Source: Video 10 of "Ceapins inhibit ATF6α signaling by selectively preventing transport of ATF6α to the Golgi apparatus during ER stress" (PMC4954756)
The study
ATF6α is a transmembrane sensor of endoplasmic reticulum (ER) stress. The authors film fluorescently tagged ATF6α in cultured human cells to learn how Ceapins, which inhibit ATF6α signalling, act on it.

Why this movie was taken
It is the vehicle-only control in a set of addition-and-washout movies made with or without the protein synthesis inhibitor cycloheximide and with or without Ceapin-A1. Human U2-OS osteosarcoma cells stably express GFP-ATF6α (shown in grey, single channel). They were pretreated for 3 h with ethanol (vehicle for cycloheximide). During imaging DMSO (vehicle for Ceapin) was added just after the frame marked 0 min; about 16 min later the cells were washed once with PBS and given fresh medium with ethanol and DMSO vehicle only. No Ceapin, cycloheximide or ER stressor was used. Spinning disk confocal, 20x air objective, 37 °C, one frame per minute; the printed clock runs from -2 to 32 min. Single field, no scale bar in the frames.

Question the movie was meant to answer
Does the distribution or brightness of GFP-ATF6α change over time with vehicle addition, washing and imaging alone, and if so, when and where?

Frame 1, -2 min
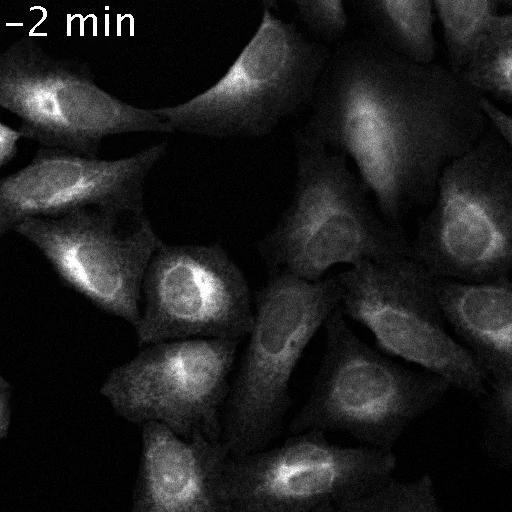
GFP-ATF6α is sitting in the ER membrane network before any addition, in unperturbed cells pretreated only with ethanol. ATF6α spans the ER membrane, its stress-sensing domain in the lumen and its transcription factor domain in the cytosol. Other work shows that unfolded proteins release it to travel in COPII vesicles to the Golgi, where the proteases S1P and S2P free the cytosolic fragment to enter the nucleus and induce chaperone genes (PMC4954757). Ceapins, in other work, hold ATF6α in the ER, gathered into foci (PMC6588346). This control asks whether DMSO, a PBS wash and imaging alone can move or dim the reporter.

The protein outlines many nuclei as a thin rim, as expected because the nuclear envelope is continuous with the ER, and fades through a fine reticular cytoplasm toward the thin cell edges. Most cells concentrate it beside the nucleus, in one case around a small dark hollow. This is probably dense ER, perhaps with some Golgi pool; without a Golgi marker I cannot separate them. Nuclear interiors are moderately bright, from basal cleaved fragment or from ER light above and below the nucleus. Levels differ between cells, likely reflecting expression and thickness. One cell, at the lower edge of the group, carries two bright spots over its nucleus, possibly folds of nuclear envelope. I see no scattered cytoplasmic puncta resembling Ceapin-type foci.

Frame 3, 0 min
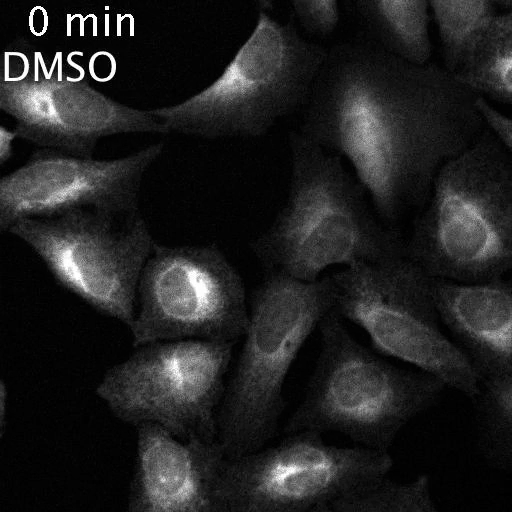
GFP-ATF6α keeps its resting ER distribution over these two minutes. DMSO goes in just after this frame, so despite the label this is still baseline. The same cells hold the protein in the same places: the thin nuclear rims, the dense pool beside each nucleus and the faint reticular periphery all persist. The cell with the small dark hollow keeps its bright collar, so the hollow is a lasting structure that excludes the reporter, possibly a vacuole or the centrosomal region.

Nuclei do not brighten relative to the cytoplasm, and no scattered foci appear. A steady pattern does not mean the molecules are still, since ATF6α can diffuse within the membrane and low-level synthesis and turnover could balance unseen. All the cells shift together by a small amount, which is stage movement rather than migration. Two minutes is too short to judge slow bleaching or drift in expression, but any sudden redistribution after this point would stand out.

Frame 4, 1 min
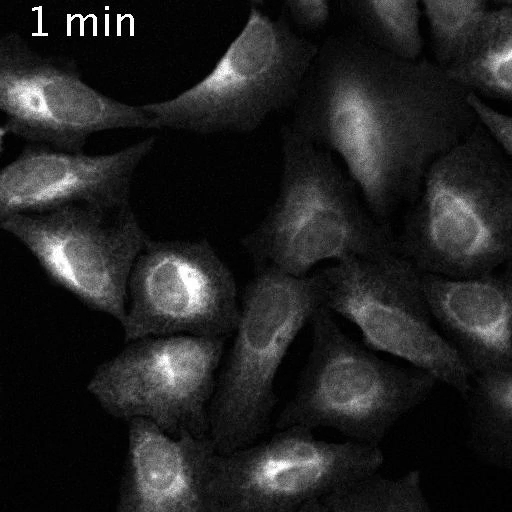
GFP-ATF6α stays in the ER through the first minute after DMSO, so neither the solvent nor the fluid disturbance of adding it causes an immediate rearrangement. Each cell keeps its own pattern: the dense pool on the same side of the nucleus, the collar around the dark hollow, and the faint reticular periphery out to the thin processes. No foci appear, and nuclei do not brighten against the surrounding cytoplasm.

The cells do become about 7% brighter in this one step. Dense pools, nuclei and thin margins all rise by nearly the same fraction, in cells of every expression level, so this is not protein moving between compartments. A minute is also too short for that much new reporter. The whole field shifts at the same moment and some nuclear rims look crisper, so a change of focus or light path on adding the fluid is the likely cause. Cell outlines and contacts hold, with no sign of swelling or retraction.

One minute can exclude only a very fast vehicle effect. In other work, stress-driven traffic to the Golgi and cleavage take tens of minutes, so slower responses remain untested here.

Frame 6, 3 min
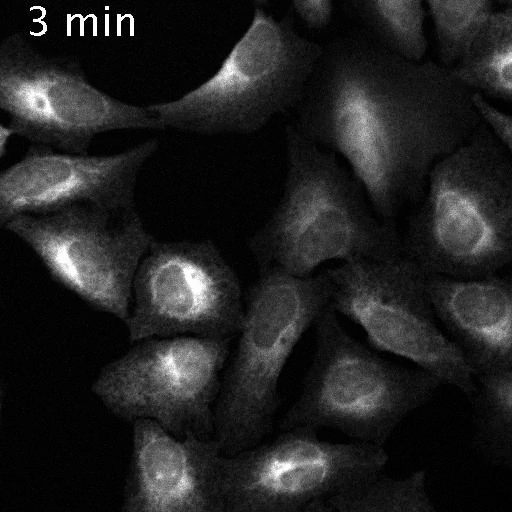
GFP-ATF6α keeps its resting ER distribution three minutes after DMSO, so the solvent still causes no visible clustering or export. Each cell holds its dense perinuclear pool on the same side of the nucleus, including the crescent in the rounded cell and the collar around the dark hollow, and the reticular periphery stays free of new foci. If foci appear this early in the Ceapin-treated companion movies, DMSO alone would not explain them.

Nuclear rims that looked crisp at 1 min are now softer in some cells, while a patch over the rounded cell's nucleus stands out slightly more. These mixed changes fit a small shift in focal plane, with ER above or below the nucleus contributing light, and support the earlier focus explanation over protein moving into or out of the envelope. Nuclei show no consistent gain over the cytoplasm, so there is no sign of a surge in cleaved fragment, although a small basal flux would go unseen.

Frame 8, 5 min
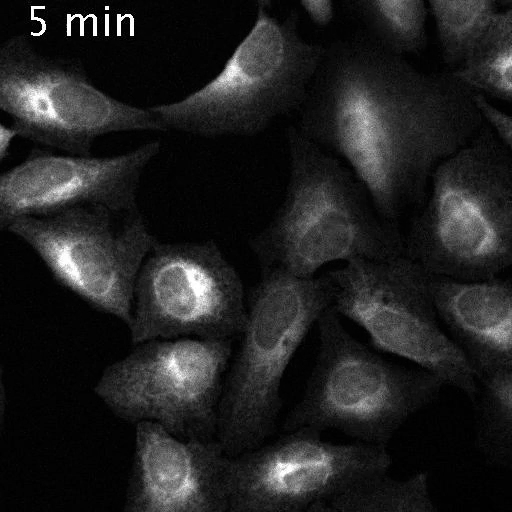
GFP-ATF6α remains spread through the ER five minutes after DMSO, with no scattered foci, no export to a new compartment and no nuclear gain over the cytoplasm. The dense perinuclear pools keep their side of the nucleus in each cell. Overall brightness has held since the small rise at 1 min, so any bleaching is balanced or too slight to detect.

Nuclear rims are sharper again in several cells, including the rounded cell. That reversal fits drifting focus better than protein cycling through the envelope. The two spots over the lower cell's nucleus have stayed in place since before DMSO, so they are lasting structures, perhaps folds or invaginations of the nuclear envelope, and not a response to the solvent.

The dark hollow is not unique to one cell: the elongated cell has a smaller one beside its nucleus, present throughout this interval, and the rounded cell's bright pool contains another. Small reporter-free structures, probably vacuoles or other organelles displacing ER, thus seem to be part of the resting state rather than a response to vehicle.

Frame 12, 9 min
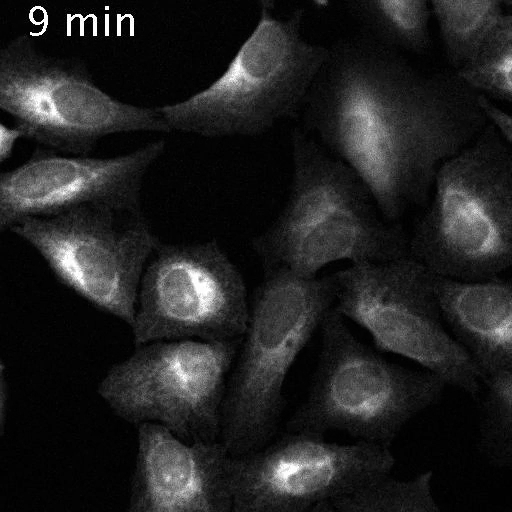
GFP-ATF6α stays in the ER nine minutes after DMSO in nearly every cell, with no scattered foci and no nuclear gain on the cytoplasm. Overall brightness is steady.

One cell is changing. In the right-hand cell whose nucleus is indented, the reporter thickens into a compact patch beside the nucleus: relative to the rest of the field, the patch has gained roughly a sixth since 1 min, while the cell's thin periphery has not brightened. ER may be gathering beside the nucleus, the cell may be thickening there, or some ATF6α may be reaching the Golgi; one unmarked cell cannot decide. With no matching change across its neighbours, it is unlikely to be a general solvent response.

The dark hollows persist with their collars of reporter, supporting stable organelles that displace ER, and a further small hollow becomes distinct within the triangular cell's pool around 6 to 7 min. In the spindle-shaped cell, the pool continues as a thin strand into the tapered process, more distinct in some minutes than others; ordinary ER remodelling or focus drift would explain it. The lower cell keeps both spots over its nucleus, as expected of nuclear envelope folds rather than cytoplasmic foci.

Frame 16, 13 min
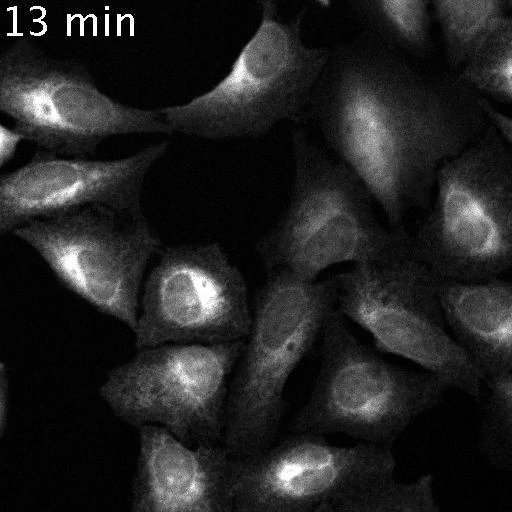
GFP-ATF6α is still held in the ER thirteen minutes after DMSO, close to the end of vehicle exposure before the wash. The reticular periphery remains free of scattered foci, nuclei do not gain on the cytoplasm, and the field as a whole is steady.

The right-hand cell with the indented nucleus keeps condensing its reporter: the patch in the nuclear notch is now about 30% brighter than at 1 min, after allowing for field-wide change, and its thin margins are unchanged. The bottom cell's perinuclear pool also spreads and brightens. Both begin well before any wash, so fluid exchange cannot be their cause. Gathering of perinuclear ER, local cell thickening or slow delivery to the Golgi could each look like this. The other cells do not follow, so DMSO is not driving a general export.

The hollows in the upper left, rounded, elongated and triangular cells persist within the ER-rich region, as expected for lasting organelles that exclude the reporter. Both spots over the lower cell's nucleus also persist. A small dark dot in the uppermost cell's nucleus becomes clearer by 13 min. It may be a nucleolus excluding reporter, but focus could equally explain its emergence.

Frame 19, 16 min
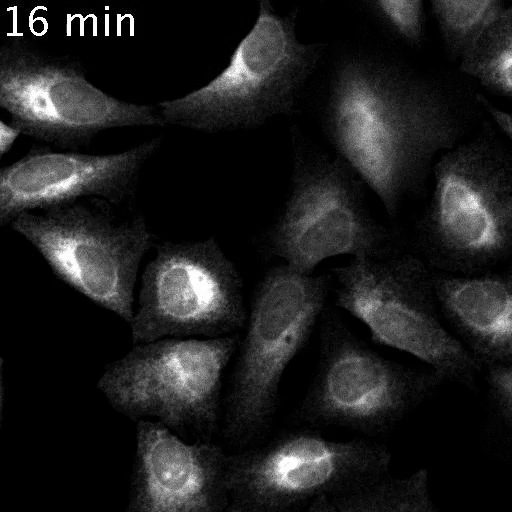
GFP-ATF6α keeps its ER distribution through the end of DMSO exposure and into the time of the wash. Dense perinuclear pools stay on the same side of each nucleus, no scattered cytoplasmic foci form, and nuclei do not gain on the cytoplasm. About sixteen minutes of vehicle has therefore caused no visible clustering and no field-wide export, though the right-hand cell keeps its condensed juxtanuclear patch.

At 16 min the thin cell margins look fainter, but the same small amount of light is lost everywhere, from cells and cell-free gaps alike, while the perinuclear pools stay bright. A uniform veil has been removed, so ATF6α has not left the peripheral ER. The vehicle and Ceapin-A1 companion movies made with cycloheximide lose or vehicle pretreatment show the same loss in the frame just before PBS, so it belongs to the wash procedure, probably removal of the medium. Nuclear rims also sharpen, consistent with less haze or refocusing.

Both spots over the lower cell's nucleus remain, as do the hollows, including the small one in the triangular cell's pool. The dark nuclear dot in the uppermost cell is no longer distinct, which weakens the nucleolus idea.

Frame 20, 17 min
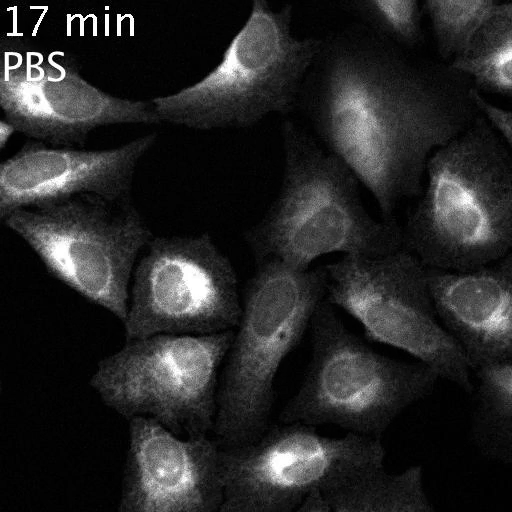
GFP-ATF6α stays in the ER in the frame that carries the PBS label, so changing the fluid and its mechanical disturbance cause no immediate clustering, export or nuclear gain. Each dense perinuclear pool keeps its side of the nucleus, the collared hollows persist, and cells hold their outlines and contacts while the whole field shifts, as expected from handling the dish. A minute is too short to rule out a slower response to the wash.

The thin margins, including the spindle-shaped cell's tapered tip, are easy to see again, and the faint light of the cell-free gaps returns with them. The peripheral ER therefore kept its reporter, and the dimming at 16 min was the uniform veil lifting for one frame. All the cells are also brighter than at 15 min, by about 12% whatever their expression level. New protein or traffic could not do this so evenly in two minutes, so focus or light path during fluid exchange is the likely cause.

Both of the lower cell's nuclear spots show, and small faint spots appear over a few other nuclei, including one in the cell at the right edge. Envelope folds passing through focus remain plausible, and these are not cytoplasmic foci.

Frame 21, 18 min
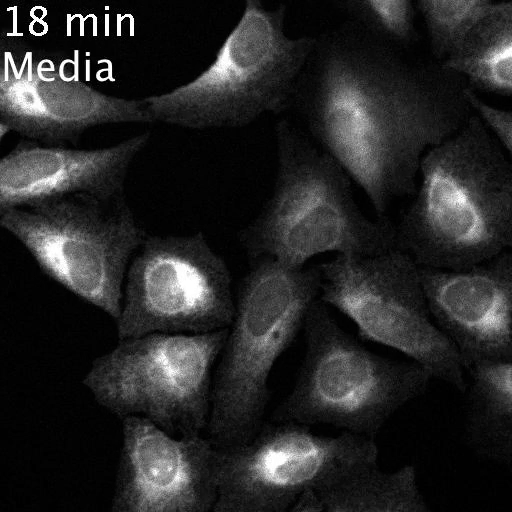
GFP-ATF6α stays in the ER as fresh vehicle medium replaces PBS, so completing the wash causes no immediate clustering, export or nuclear gain. Each dense perinuclear pool keeps its side of the nucleus, and the periphery stays free of scattered foci. The cells hold their shape and contacts while the whole field shifts again with handling, so the fluid changes have not visibly detached or rounded them.

Many nuclear rims soften and the triangular cell's small hollow blurs, while the larger collared hollows remain, which fits a focus change rather than ATF6α leaving the envelope. In the spindle-shaped cell, the strand beside the nucleus looks shorter and more looped; ER tubules may have rearranged, but the same focus change could do this.

The lower cell shows both nuclear spots again and the right-hand cell's spot fades, still consistent with envelope folds crossing the focal plane. Any slower response to the wash must be judged from later frames.

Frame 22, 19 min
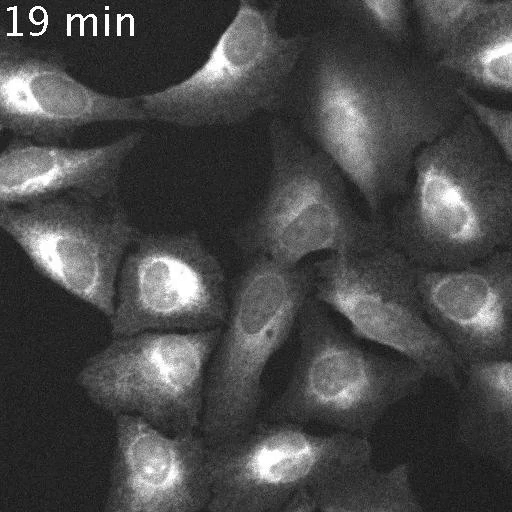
GFP-ATF6α stays in the ER as the cells return to vehicle medium, with no scattered cytoplasmic foci, no new compartment and no nuclear gain over the cytoplasm. A uniform veil of light now covers the field: cell-free gaps and cells rise by the same absolute amount, while the contrast between dense ER and thin margins is unchanged. The reporter itself has therefore not brightened.

Fluorescent fresh medium could add such a veil, but the companion movie with the same pretreatment and Ceapin-A1 shows none after its medium is added. Stray light or a disturbance during handling is at least as likely, and background cannot be used to date the medium change.

Under the veil many pools saturate the display, so fine structure inside them is hidden. The triangular cell's small hollow is nevertheless visible within its bright pool, so its blurring at 18 min was a focus effect and not loss of the structure. The spindle-shaped cell's perinuclear pool stands out beside the nucleus, weakening the case for tubule rearrangement. Cells keep their shape and contacts, but a slower response to the medium remains untested.

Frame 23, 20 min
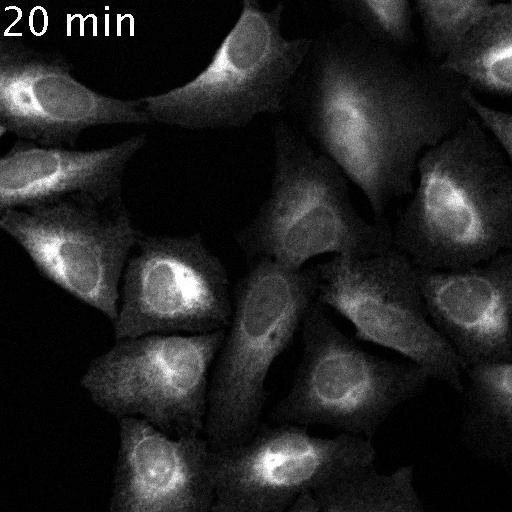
GFP-ATF6α remains in the ER after the fluid handling, with no scattered cytoplasmic foci, no new compartment and no nuclear gain over the cytoplasm. The cell-free gaps and the cells lose the same light in one minute, so the uniform veil has gone. Dense perinuclear pools, nuclear rims and thin margins all persist. So brief a veil was not a settled property of the fresh medium.

The cells' own light also drops by about 6%, in strong and weak expressers alike, undoing much of the rise seen around the PBS step. ATF6α turnover would not act so evenly within a minute, so a return of focus or light path after handling is more likely. Brightness settles slightly above the level before the wash.

With the veil gone, the ER's texture is easier to see. Small reporter-free hollows stand out within the bright pools of the rounded cell and the bottom cell, along with the persistent one in the elongated cell. They were probably masked by glare or focus and are not newly formed. The cells keep their shape and contacts, so the handling has not visibly injured them.

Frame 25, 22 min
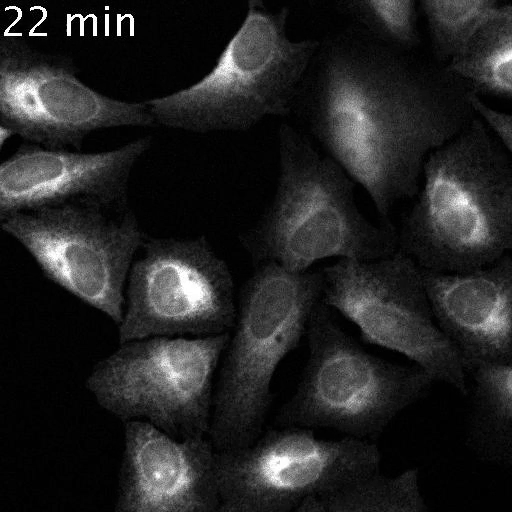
GFP-ATF6α stays in the ER about six minutes after the wash began, so the fluid exchange has set off no delayed clustering or export so far. Dense perinuclear pools keep their side of each nucleus, nuclei do not gain on the cytoplasm, and no scattered cytoplasmic foci form. The cell-free gaps stay dark while cell brightness holds, supporting the view that the 19 min brightening was a passing veil of light rather than a pulse of reporter.

The hollow in the elongated cell looks rounder at 22 min than at 21 min, and the rounded cell's persists; these reporter-free organelles may turn or shift within the ER, though noise or focus could alter so small an outline. The bottom cell's hollow is clear at 21 min, then blurs while its bright pool remains, which fits a change of focus better than the structure filling with ER.

Both spots over the lower cell's nucleus remain in the same places, as they have since before DMSO. Such persistence fits lasting folds or invaginations of the nuclear envelope; in other cells, double-membrane nuclear invaginations carry ER proteins and stay stable through interphase (PMC9243388). The right-hand cell also keeps its condensed juxtanuclear patch. Cells hold their contacts and spread shape.

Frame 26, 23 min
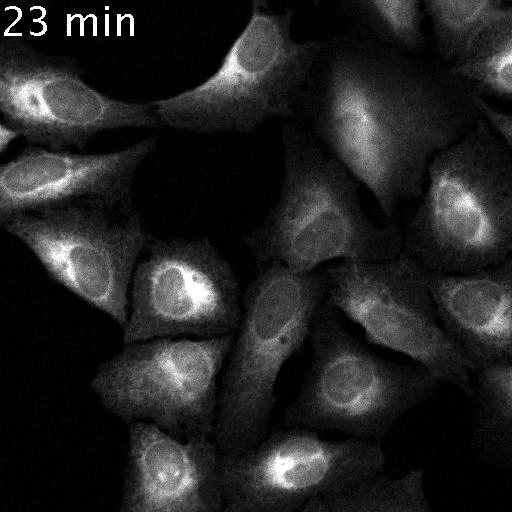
GFP-ATF6α keeps its resting ER distribution about seven minutes after the wash began. The dense perinuclear pools stay on the same side of each nucleus, no scattered cytoplasmic foci form, and nuclei do not gain on the cytoplasm. All the cells shift together by a small amount while their contacts hold, so this is stage movement and not migration.

The reporter-free hollows persist in the upper left, rounded and elongated cells. The elongated cell's hollow varies in outline from minute to minute without a trend, so its apparent roundness gives no evidence that an organelle is turning. The rounded cell's hollow is slightly clearer, and the lower cell's nuclear spots remain in place. Such mixed changes fit small focus differences between cells at different heights. Brightness has not fallen since the last minute, though slow loss balanced by new synthesis would be hidden here, because translation is not blocked.

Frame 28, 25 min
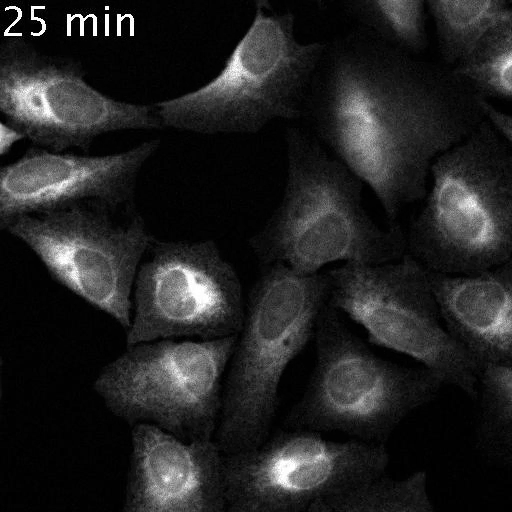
GFP-ATF6α keeps its resting ER distribution about nine minutes after the wash began, so the wash still shows no delayed effect on where the sensor sits. Dense perinuclear pools keep their side of each nucleus, nuclei do not gain on the cytoplasm, and no scattered cytoplasmic foci form. In the Ceapin-A1 companion with the same pretreatment, foci that formed within minutes of the drug have largely dispersed by this clock time, so washing itself does not make or hide foci here and the dispersal there reflects drug removal.

The hollows in the upper left, rounded, elongated and triangular cells remain, as expected for lasting organelles that displace ER; the triangular cell's now sits against the nuclear side of its pool. In the cell just below the rounded one, the bar-like pool beside the nucleus has faded a little since 20 min while the surrounding field is nearly steady. Local ER spreading is possible, but nuclear rims sharpen in some cells and soften in others, so a focus change is the simpler explanation. The lower cell's nuclear spots persist. The whole field is about 3% dimmer than a minute ago, too even a dip to mean ATF6α loss.

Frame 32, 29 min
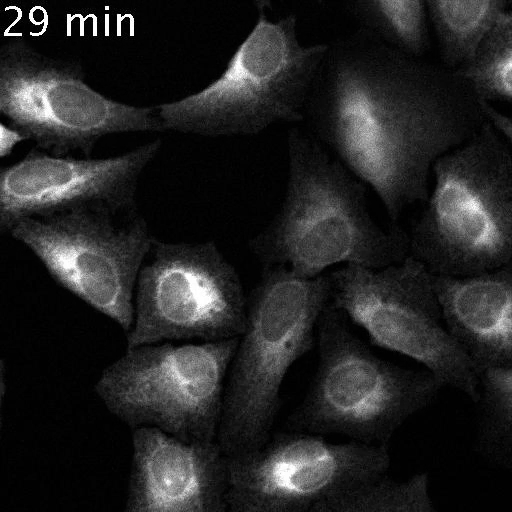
GFP-ATF6α still sits in its resting ER distribution about thirteen minutes after the wash began, so the handling has caused no delayed clustering, export or nuclear gain. Dense pools keep their side of each nucleus. Field brightness has been level within a few per cent since 20 min, so bleaching and turnover cause no net loss here, although synthesis could be replacing some.

In the upper-left cell, the hollow looks slightly narrower at 28 to 29 min than at 25 to 26 min, with tiny dark gaps nearby. The change is small and no larger than its variation since 20 min, so a vacuole-like organelle turning or shrinking is only a guess; the same cell's nuclear rim sharpens meanwhile, and a different focal slice could explain it. The triangular cell's hollow now opens toward the nucleus and reads as a notch in the pool's edge, as if ER on that side had thinned or shifted.

The bar-like pool below the rounded cell stays bar-shaped, and its slow fading since 20 min has levelled off. The right-hand cell's juxtanuclear patch remains condensed.

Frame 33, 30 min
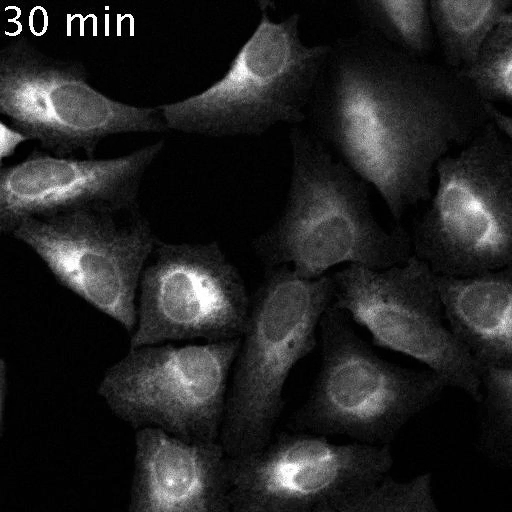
GFP-ATF6α keeps its resting ER distribution about fourteen minutes after the wash began. Dense perinuclear pools stay on the same side of each nucleus, no scattered cytoplasmic foci form, nuclei do not gain on the cytoplasm, and overall brightness holds. The cells shift together while keeping their contacts, which is stage movement.

The triangular cell's small hollow persists beside its nucleus, now as an open notch in the pool. The upper-left cell's hollow keeps its size, giving no support to closure of a vacuole. Both fit organelles that displace ER for the whole movie while their outlines shift a little.

In the spindle-shaped cell, a small spot seen over the nucleus at 28 to 29 min is now joined by a faint line that crosses part of the nucleus toward its rim. A groove or fold of nuclear envelope entering focus would look like this, making folds a more plausible source of the nuclear spots elsewhere, though one frame cannot establish it.

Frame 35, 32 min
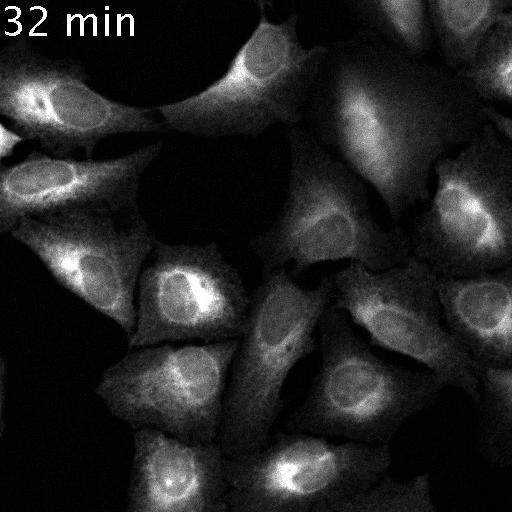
GFP-ATF6α stays in the ER to the end of the control, but two neighbouring cells pull apart abruptly in the last minute. The elongated cell and the cell above it still touch along a narrow seam at 31 min, beside small gaps that were there all along. By 32 min the seam is an open gap about half as wide as the elongated cell's nucleus. The elongated cell's upper end narrows and its nucleus shifts slightly away from the gap, while the upper cell's lower margin draws back and its nucleus flattens on that side. These opposed local movements cannot be stage shift. Probably a contact under actomyosin tension gave way and both edges recoiled, which fits so sudden an opening better than slow crawling; a late effect of handling or light cannot be excluded.

The separation does not move the reporter: both cells keep their perinuclear ER, and the elongated cell's hollow persists. Elsewhere no scattered foci, nuclear gain or general dimming appears. Vehicle, wash and imaging thus leave ATF6α at rest in most cells over this half hour; the condensed patch in the right-hand cell is the main exception.

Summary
ATF6α is an ER membrane stress sensor. In other work, unfolded proteins release it to the Golgi, where proteases free a fragment that enters the nucleus. Here, unstressed cells hold GFP-ATF6α mainly in the nuclear envelope, a dense perinuclear pool and a faint reticular periphery, though without a Golgi marker part of that pool could be Golgi. This pattern holds from -2 to 0 min, through DMSO (until about 16 min), and through washing and vehicle medium to 32 min. No scattered cytoplasmic foci form, and nuclei do not consistently gain on the cytoplasm. Uniform changes in background at 16 and 19 min, and in cell brightness around 17 to 20 min, follow handling and optics.

Two cells depart from this rest. The right-hand cell with the indented nucleus condenses reporter into a juxtanuclear patch, about 30% brighter by 13 min and still rising at 32 min; the bottom cell's pool brightens less. Both begin before the wash. Between 31 and 32 min two neighbours pull apart abruptly, while keeping their ER pools.

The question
The movie answers distribution clearly at this resolution: vehicle, washing and imaging cause no clustering and no widespread redistribution. The density of small spots stays flat here, whereas in the Ceapin-A1 companion with the same pretreatment it rises about fourfold within a minute of the drug and falls back after washout. Brightness does change, but mostly evenly. Cells gain about 7% at 1 min, when DMSO goes in, peak near 20% above baseline at 17 min, and stay about 10% above it, within a few per cent, from 20 to 32 min. All brightness levels follow together, in steps tied to fluid handling, so focus or light path is likelier than new ATF6α. The cycloheximide-treated vehicle companion also rises and does not fade, so new synthesis is not needed. No net bleaching is evident. Small changes in nuclear fragment or slow ER-to-Golgi flux cannot be excluded.

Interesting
1. The right-hand cell's patch gains about half again by 32 min relative to the field, while its whole signal rises about a sixth. This could be ER gathering, cell thickening or Golgi delivery in one cell. Confidence in the gain is high, in its cause low. It starts too early to follow the wash. Z-stacks with ER, Golgi and membrane markers would separate these.

2. Dark hollows persist inside ER-rich regions in several cells, with only small changes of outline. Organelles such as vacuoles, lysosomes or lipid droplets may displace ER. I am confident that these regions are poor in reporter, but unsure of their identity. Lysosome, lipid and centrosome markers with three-dimensional imaging would test this.

3. Two bright spots sit over the lower cell's nucleus from -2 to 32 min. They could be nuclear envelope folds or invaginations, which in other cells carry ER proteins and are stable (PMC9243388), or local ATF6α accumulation. Confidence in folds is moderate. A lamin label, a second ER membrane marker and high-resolution z-stacks would distinguish them.

